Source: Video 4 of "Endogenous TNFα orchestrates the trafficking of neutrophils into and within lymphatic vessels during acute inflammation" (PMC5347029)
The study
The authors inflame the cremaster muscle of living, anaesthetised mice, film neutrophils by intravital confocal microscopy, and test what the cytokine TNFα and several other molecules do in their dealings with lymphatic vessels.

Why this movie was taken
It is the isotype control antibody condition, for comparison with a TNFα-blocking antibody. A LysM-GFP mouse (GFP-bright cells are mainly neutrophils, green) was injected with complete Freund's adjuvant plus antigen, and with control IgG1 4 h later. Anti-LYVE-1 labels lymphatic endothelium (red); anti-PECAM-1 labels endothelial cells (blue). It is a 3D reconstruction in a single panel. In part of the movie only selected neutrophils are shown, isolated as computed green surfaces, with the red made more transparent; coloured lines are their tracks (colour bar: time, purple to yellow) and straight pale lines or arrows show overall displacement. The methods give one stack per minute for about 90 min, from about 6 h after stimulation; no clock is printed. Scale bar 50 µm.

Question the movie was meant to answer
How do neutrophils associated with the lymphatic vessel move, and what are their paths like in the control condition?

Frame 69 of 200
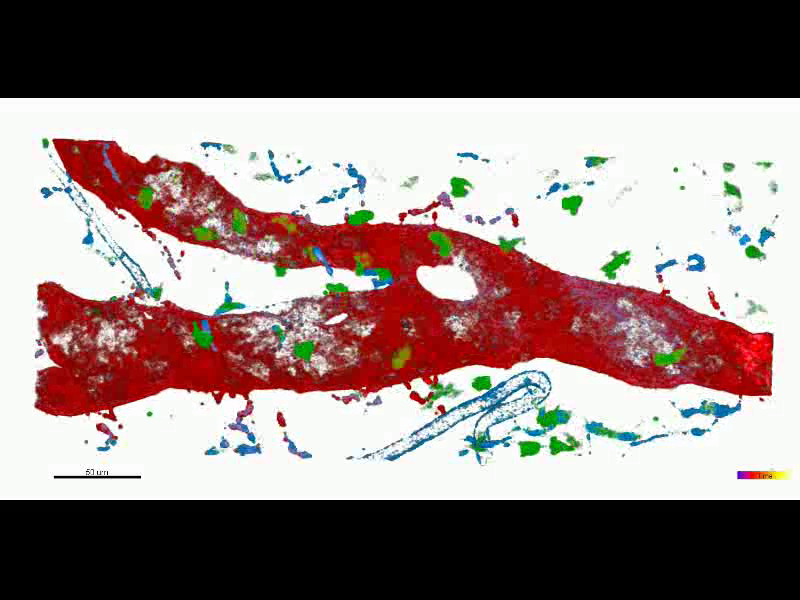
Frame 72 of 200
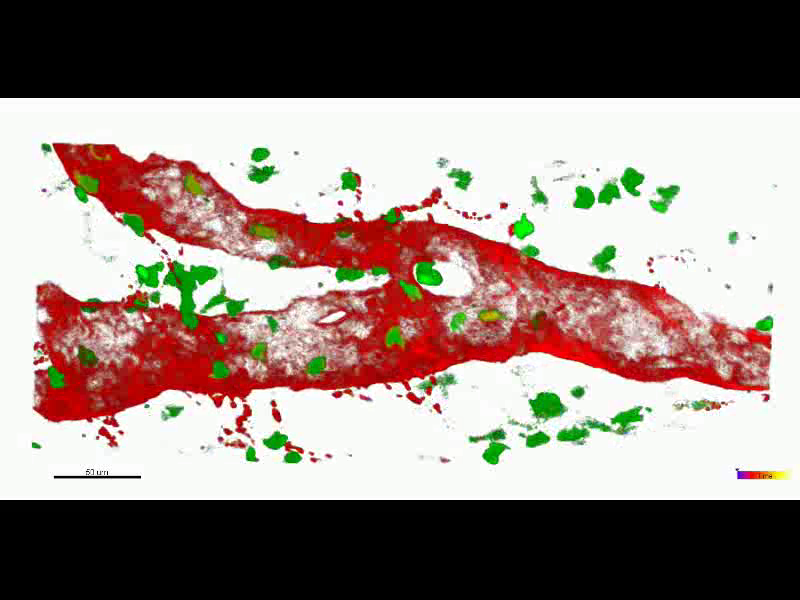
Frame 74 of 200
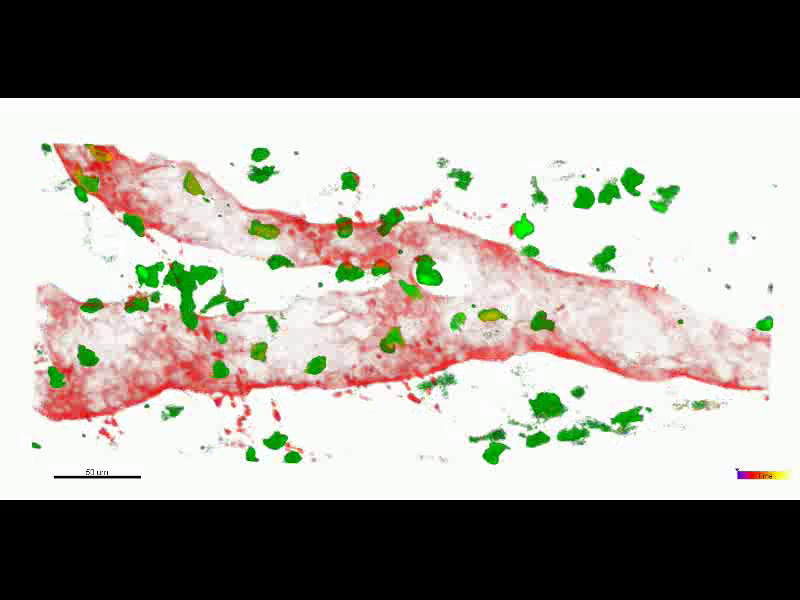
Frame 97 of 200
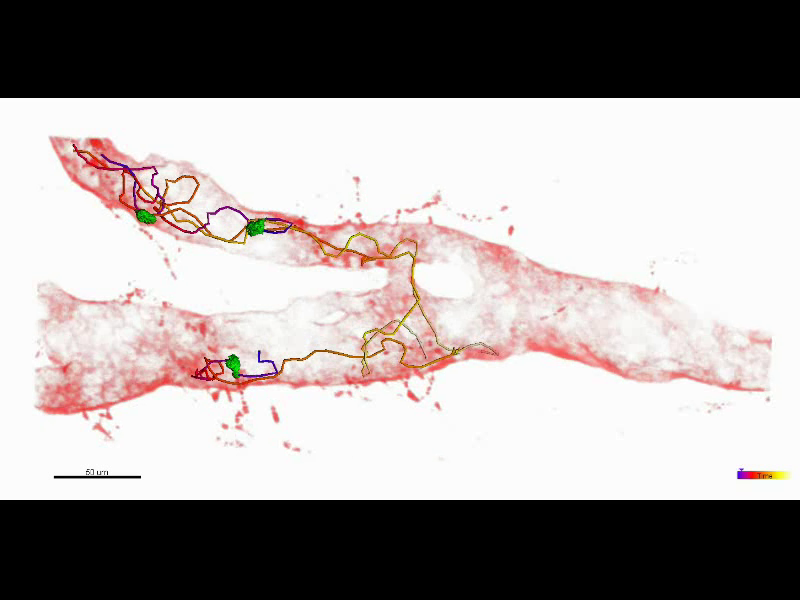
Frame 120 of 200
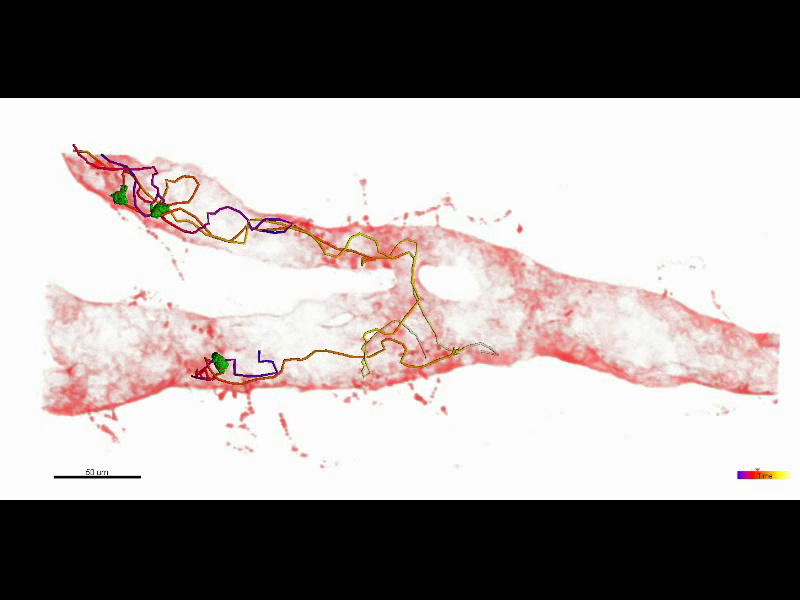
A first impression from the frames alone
The suspected exit and the lost track are probably the same moment seen twice. Cell positions match between the two playbacks: frame 42 with 143, 52 with 156, and 57 with 161. The bright cell bulging over the outer wall at frame 57 therefore coincides with the interval in which the tracked lower-branch cell is lost (present at 156, absent at 161). This corrects the summary, which treated the two as separate support. It also gives a specific hypothesis: the track ended because that cell crossed the wall. At least four cells crowd there in frame 52, so which one bulges out is not known. Exit from a lymphatic back into tissue would be the reverse of the expected drainage route.

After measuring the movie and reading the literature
Bulging cell and lost track are different cells
The neutrophil that seems to bulge from the lymphatic vessel is not the one whose computed surface disappears at that moment: a cell is still visible at the tracked cell's last position, about 20 µm away, and whether that cell left the vessel one step later cannot be tested in this single-view movie.

First, what cannot be tested: exit across the wall needs cross-sections of the original stacks, and this movie offers one blended view. What can be tested is whether the bulging cell and the lost track are one cell. They are not, in the one matched time point that matters.

The timing is right. Matching computed surfaces with the raw green cells places frame 160/161 on frame 57 and 162/163 on 59. The lower-branch surface is last seen at 158/159, small and ring-shaped, and is absent from 160.

At frame 57 two neutrophils are present. One lies within 2 px of the tracked cell's last position, tinted by overlying red, though its core is less so and only 28 pixels lie over dense wall. The bulging cell is about 22 µm away, 97% within the vessel outline and hardly tinted, which puts it on the viewer's side. It was probably a tissue cell crawling over the outside, but its backward link passes through crowded, partly tinted clumps. The lost track is most simply a failed surface; that cause is inferred.

A weaker version survives for one cell. One displayed step later nothing tinted is at the tracked cell's place, and a bright cell straddles the lower edge 16 px away with a thin tail where the tracked cell had been; bright cells are then outside in 61 and 63. A tinted cell's nearest neighbour turns untinted in 4 of 96 pairs. Against it: the part still over the wall lies in front of it; no squeezed body is seen; the other three switches were not checked; unassigned tinted cells reappear nearby at 63 and 65, and could be the same cell still inside; and the bulging cell could have reached that spot with a step only slightly longer than the tracked cell's longest. I put true exit at 22-25%.

No such event was seen in 2 comparable movies, neither fully tested: Video 6 by its surfaces, Video 5 by one sheet.

The paper describes entry and luminal crawling; Figure 5a uses these tracks and marks no exit, and the text and legends read mention none. T cells leaving skin lymphatic capillaries within 2-5 min are published (PMC6440485), and lumen-to-tissue crossing is poor for most cells in vitro (PMC5431648). The finding as stated does not stand. Sections of the one-minute stacks between the points shown at 158 and 163 would settle what became of the tracked cell.

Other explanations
All concern the fate of L after frame 57; the mechanism is untested in every case.
1. L leaves the vessel between 57 and 59 (one candidate cell). For: L is gone from its place; W is the nearest cell (16 px), with its tail at L's last position; pairing L->W (16 px) plus B->(443,394) (about 28 px) is shorter than B->W (about 38-40 px) with L unexplained; a veiled cell's nearest next-point cell is unveiled in 4 of 96 pairs, this being one. Against: the part of W still over the wall is unveiled, so it lies in front of the wall, not half in the lumen; no squeezed body; the other 3 of the 4 switches were not checked and occur within the outline (85-100%... 0.95-1.0 inside), so such switches also arise away from the edge, plausibly by mistaken identity; unassigned veiled cells appear nearby afterwards, (424,363) in 63 and (451,340) in 65, either of which could be L still inside. About 25%.
2. W is B or another tissue cell and L stayed, or was moved within the vessel. For: B is already nearly unveiled; 38-40 px is just above L's largest step (36 px), and other tracked cells step up to about 50 px; the later veiled cells. Against: tail geometry; L not seen inside at 59 or 61. About 45%.
3. L was under or in the wall, never luminal. For: a cell beneath would also look veiled. Against: the authors selected it as intraluminal; W's overlap is in front. About 20%.
4. Drift or display error. Shifts of 5-6 px in playback 1 are too small for 16-40 px moves but blur the edge. Aligned LYVE-1 texture barely changes with time (0.67 to 0.58 in playback 1, 0.92 to 0.87 in playback 2), so a stable vessel and a repeated red image cannot be separated. About 5-10%.

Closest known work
Nearest, opened: PMC6440485. In inflamed mouse ear skin, T cells but not dendritic cells exit lymphatic capillaries into tissue, squeezing through in about 2-5 min, 5-10% of intralymphatic T cells per 45 min. Same: living tissue, luminal cell returning to tissue. Differs: T cells and skin capillaries with a visible squeeze; here one neutrophil in muscle with no crossing shown. What would be left as new is only the cell type and tissue, and only if the exit is real.
Opened: PMC5431648, in vitro: most cell types tested cross lymphatic endothelium poorly from lumen to tissue, CD8 T cells equally both ways. PMC6546724, review: neutrophil entry, crawling and transport, no exit in the passages returned. PMC5347029, source. Abstract only: PMC8231499, lymph-borne neutrophils in lymph nodes. Six searches found no paper on neutrophils leaving a lymphatic into tissue; that is not proof of absence.

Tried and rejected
Could not be run: orthogonal sections; the undisplayed one-minute stacks; raw-playback matching in Videos 5 and 6 (all 40 calls used).
Whole-image frame matching found only splices (52 resembles 1; 68-69 resemble 43-44), so cell-position matching was used. First colour-bar crop was off target; the second shows a pointer, no clock, fading late in playback 1, so the step of about 2 min is inferred from 43 points for 90 min. The red-veil ratio is imperfect: tracked intraluminal cells over pale patchy wall read as low as 0.08, so it was used only over dense wall, where 36 of 167 detections of all cells are still unveiled. B merged with a static green object by the spur (561 px) and was separated (266 px). The other three veiled-to-unveiled pairs were not followed.

